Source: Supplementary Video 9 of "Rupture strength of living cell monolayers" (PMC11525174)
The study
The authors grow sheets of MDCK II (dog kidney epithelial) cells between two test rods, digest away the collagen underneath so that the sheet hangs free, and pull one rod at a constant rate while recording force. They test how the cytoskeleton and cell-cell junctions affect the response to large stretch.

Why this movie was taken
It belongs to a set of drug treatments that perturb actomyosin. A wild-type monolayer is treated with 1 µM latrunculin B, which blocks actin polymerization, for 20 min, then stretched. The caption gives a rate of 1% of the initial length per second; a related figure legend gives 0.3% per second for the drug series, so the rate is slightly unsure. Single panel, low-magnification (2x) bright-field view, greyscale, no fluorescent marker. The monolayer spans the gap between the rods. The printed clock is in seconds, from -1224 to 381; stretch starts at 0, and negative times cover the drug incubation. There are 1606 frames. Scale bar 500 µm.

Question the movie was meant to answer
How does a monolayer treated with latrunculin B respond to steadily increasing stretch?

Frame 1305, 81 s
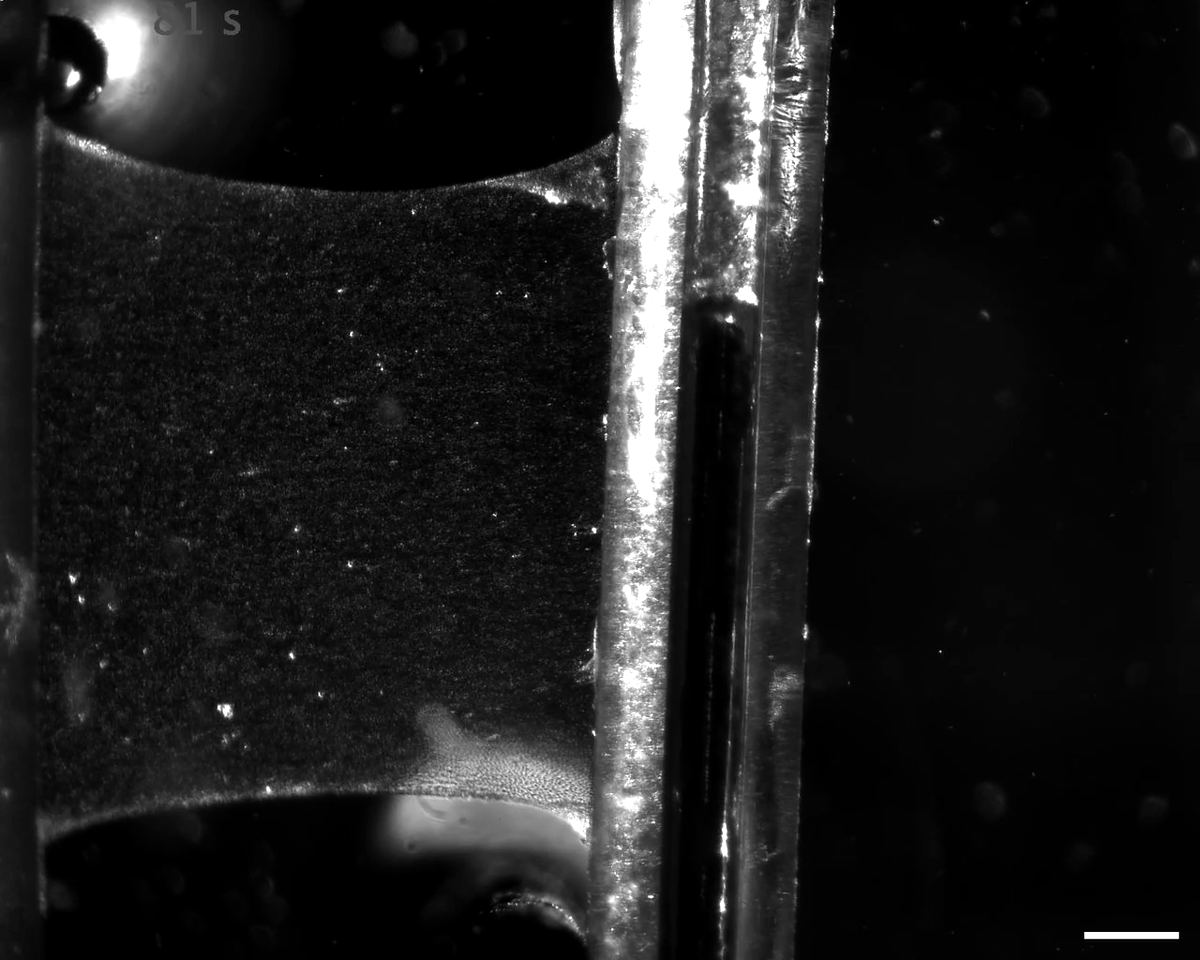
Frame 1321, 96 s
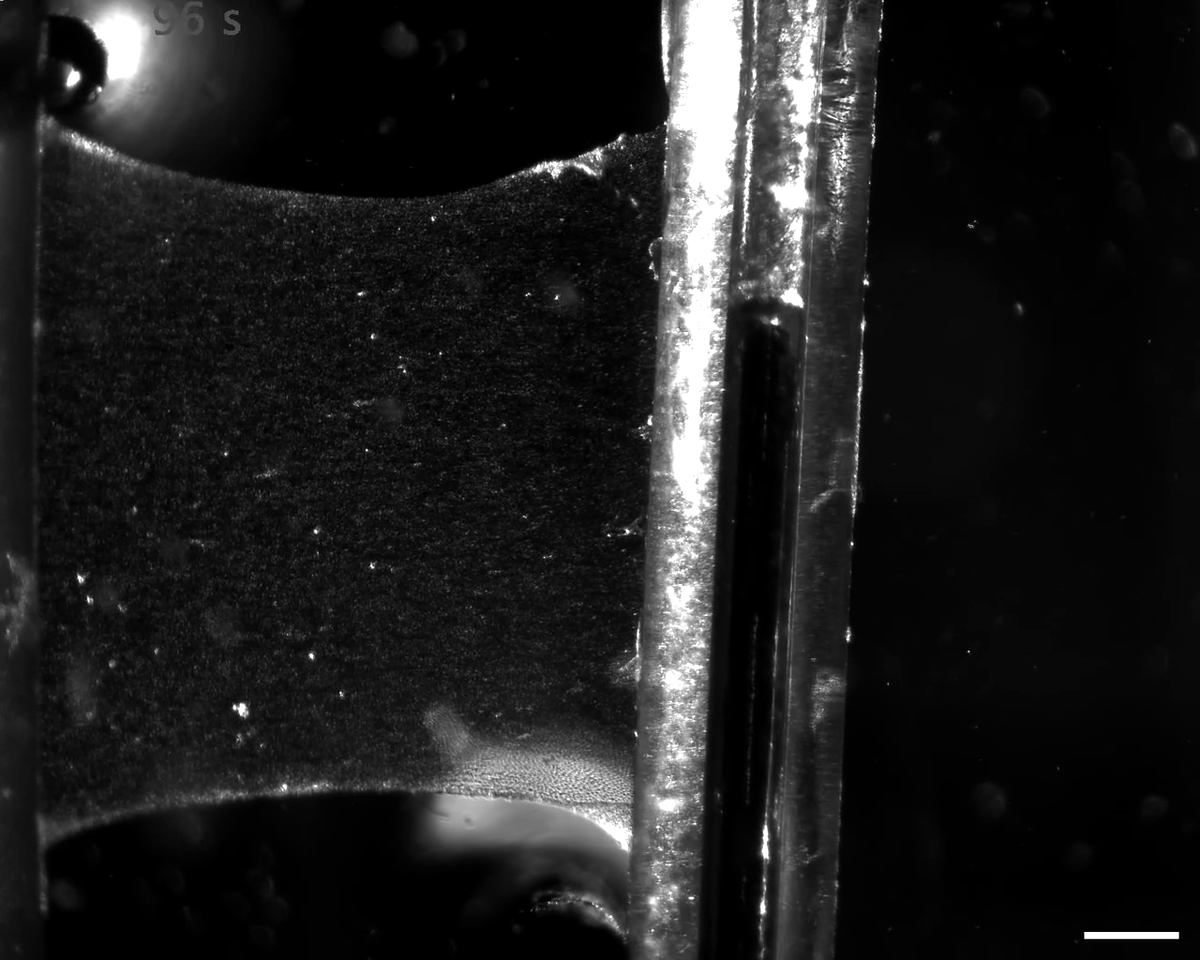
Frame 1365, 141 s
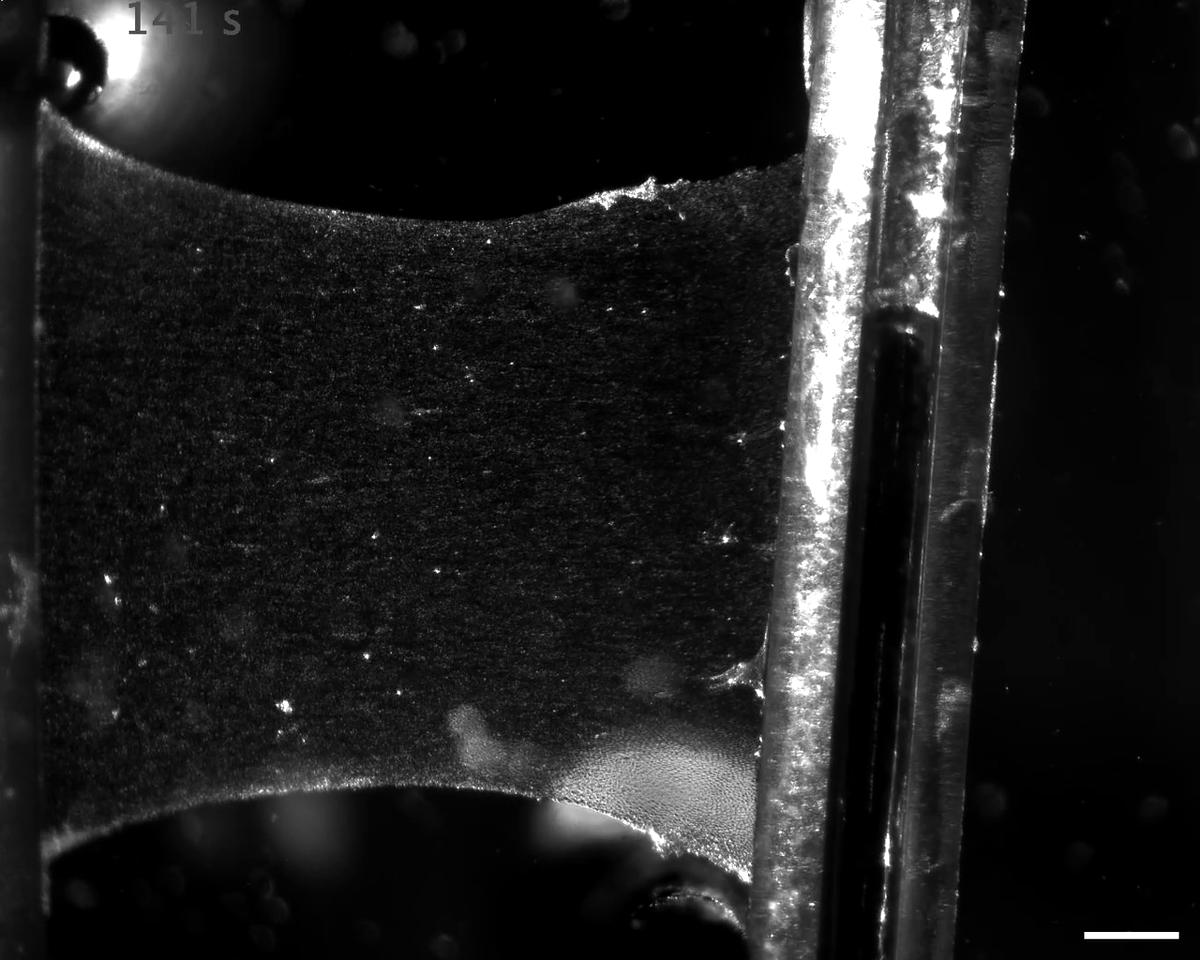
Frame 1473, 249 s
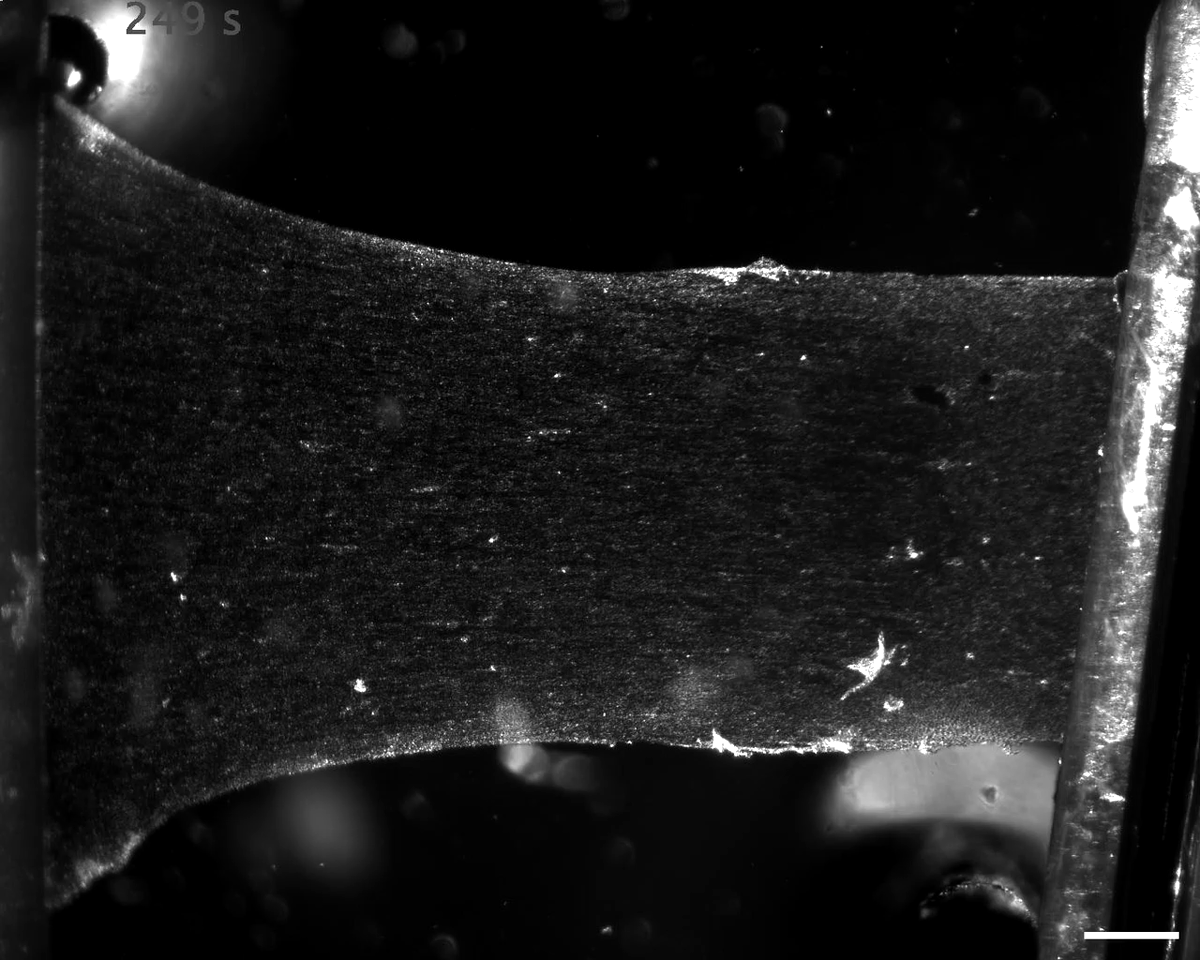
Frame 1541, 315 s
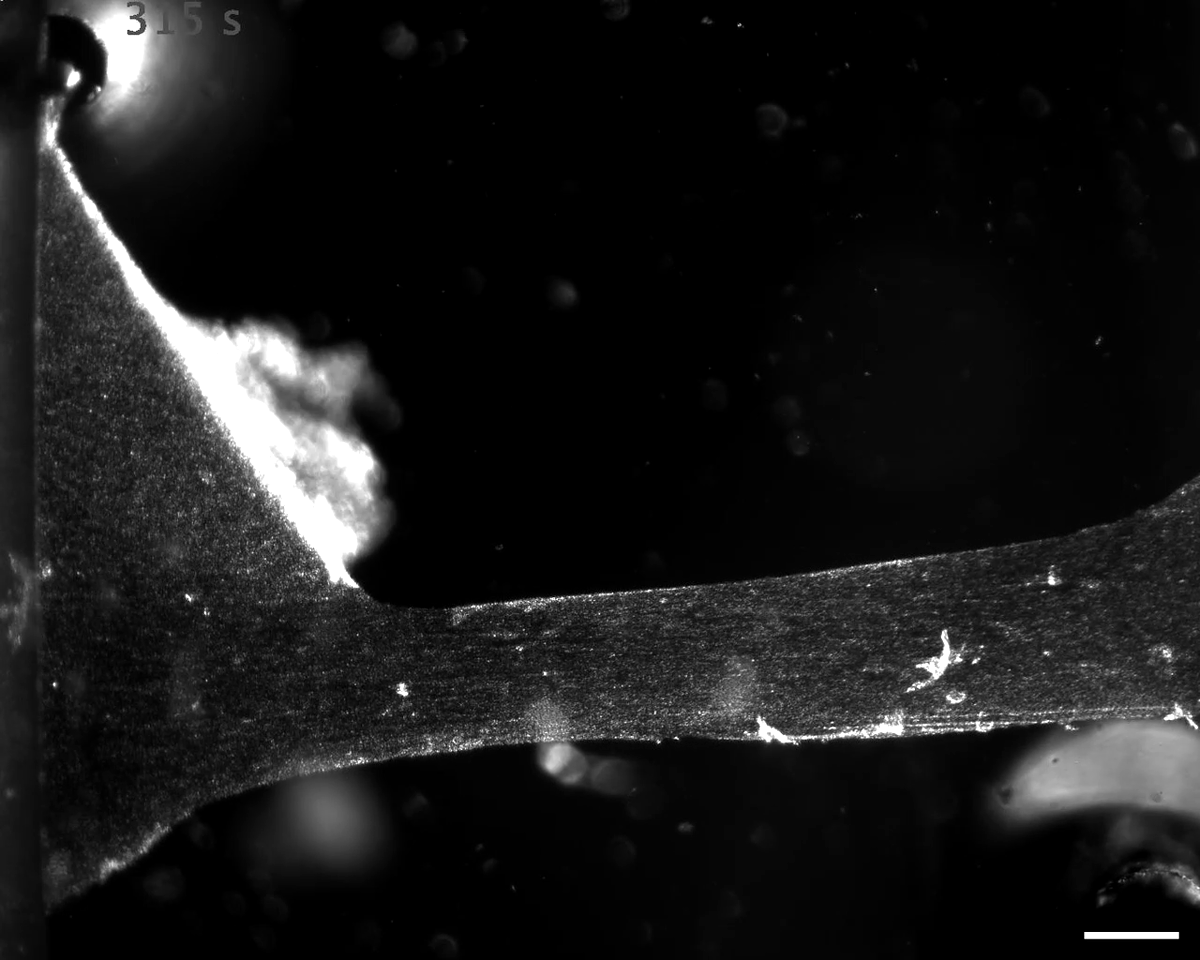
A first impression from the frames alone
The fatal hole starts near the line that once sat at the moving rod's edge, on a dim band between suspended tissue and tissue drawn off the rod. The bright clump that touches the moving rod at 141 s lies about 1 mm inside it by 249 s (my rough reading of the sheets). A dim transverse band appears at about that distance from the rod, with somewhat brighter tissue between it and the rod. The first slit opens at about 234 s on or beside this band, also about 1 mm from the rod. The hole may therefore start at a seam: cells long suspended on one side, cells that were stuck to the rod until recently on the other, with a step in thickness, prestrain or junction maturity. The paper's DMSO sheet also failed near the moving rod, so the site may reflect the assay's seam more than the drug. Apparent rupture strength would then partly measure a boundary defect.

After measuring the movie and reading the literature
Stretched cell sheet tears in tissue off the rod
In this one stretched cell sheet, cells that had been sitting on the moving rod were pulled off it into the gap, and the fatal hole opened in this newly freed tissue, just beyond where the rod's edge had been at the start; the same clear placement was seen in only one of five other sheets.

Counts first. The first hole opened wholly in tissue drawn off the moving rod in 2 of 6 sheets: this latrunculin sheet and the DMSO sheet. Since such tissue made up about a fifth of the span here, two of six could be chance (about 0.35 if that fraction held throughout). The movies do not show that the attachment zone is weak.

What is seen in this sheet is firmer. The slit opens at about 237-243 s near x=918 at frame 1468, 0.95 mm from the rod's visible edge. Tracked backward, tissue at x=880 was already free when stretch began; tissue at the slit moved with the rod edge until about 76 s and then left it; patches nearer the rod left later. The slit therefore lies 0.16-0.22 mm on the rod side of the original line, and about 1.1 mm of tissue had come off the rod. One poor track at y=410 says the opposite, and another there failed. Edge glare limits placement to about 50 um. The dim band travels with the tissue, with its minimum on or beside the seam, so it is no fixed shadow; the slit sits on its rod-side flank. The bright clump was judged by eye.

Elsewhere, DMSO agrees on rod-derived tissue but not on the seam: its hole lies far rod-side, in tissue freed at about 220 s. In the DSP-shRNA sheet the first hole straddles the line and a later one is rod-side. The NS-shRNA hole is at or just inside the line. Two sheets go against the reading: untreated WT peels yet fails from a mid-sheet edge kink, and blebbistatin tears along its top edge toward the fixed rod.

Cause is untested. Thickness, prestrain and junction maturity cannot be read from bright field. A competing trigger exists: at 231-234 s tissue in the upper sheet drops 5-6 px in one step, just before the slit, as if the corner attachment slipped.

The source paper, the only paper opened, says cells overgrow the Tygon, calls rupture location unpredictable and sorts cracks only as edge or bulk. Extended Data Fig. 5 gives latrunculin rupture values without positions. Most other figures and the supplement's latrunculin page were not opened. Slippage at clamps is a familiar problem (abstracts), so this is a new case of a known kind. Mapping hole sites against tracked rod lines and available area across all sheets would decide whether the zone matters.

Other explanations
1) Chance weak spot or ordinary grip stress. For: one event; 2 of 6 is what area alone could give; a second dark spot opens nearer the rod. Against: placement close to the seam here. About 0.4. 2) Sudden attachment slip at the upper rod corner at 231-234 s shifts load inward. For: precedes the visible slit by seconds. Against: does not explain a hole 0.95 mm from the rod; edge drop judged by eye. Can combine with either view; about 0.35 that it contributed. 3) Fixed illumination shadow: band moves with tissue, so rejected; early shading beside the rod is possible. 4) Latrunculin-specific weakness: a rod-side hole also opens in DMSO, so not required; n=1 for each, about 0.1. 5) Tracker captured by rod-edge glare: shows only that a patch moved with the rod to within about 50 um, cannot say whether it lay on the rod or just inside; one poor track (y=410) disagrees.

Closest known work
Only the source, PMC11525174, was opened: same movies, states that cells overgrow the Tygon and classes cracks as edge or bulk; what is left as new is the tracked peel-off and the material origin of the hole in one latrunculin sheet and one DMSO sheet. Abstracts only, not opened: PMC9041186 and PMC9202137 (clamp slippage in soft-tissue tests), PMC7869995 (failure site depends on specimen shape), PMC13370384 (contact rupture in stretched MDCK islands, different assay). PMC3479493 could not be opened, so earlier mention of slippage in this assay is unchecked.

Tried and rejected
First kymograph failed from RGB handling, redone in a check. First DMSO tracks failed in low contrast, redone with local contrast normalisation and larger patches (min NCC 0.66-0.75 at the hole). Rows at y=465 in a check had a corrupted edge threshold and were not used. NS-shRNA needed a field shift of about -232 px; seeds beyond x=1030 left the field, and the edge plateau of about 25 px comes from another row (NCC 0.74). Blebbistatin: patches tracked at y=300-330, not at the edge clump where the tear begins. My first draft counted the DSP-shRNA first hole as rod-derived; its ends (x of about 583-729) straddle the line (640-660), so that is corrected. Hole positions in other movies were read by eye.

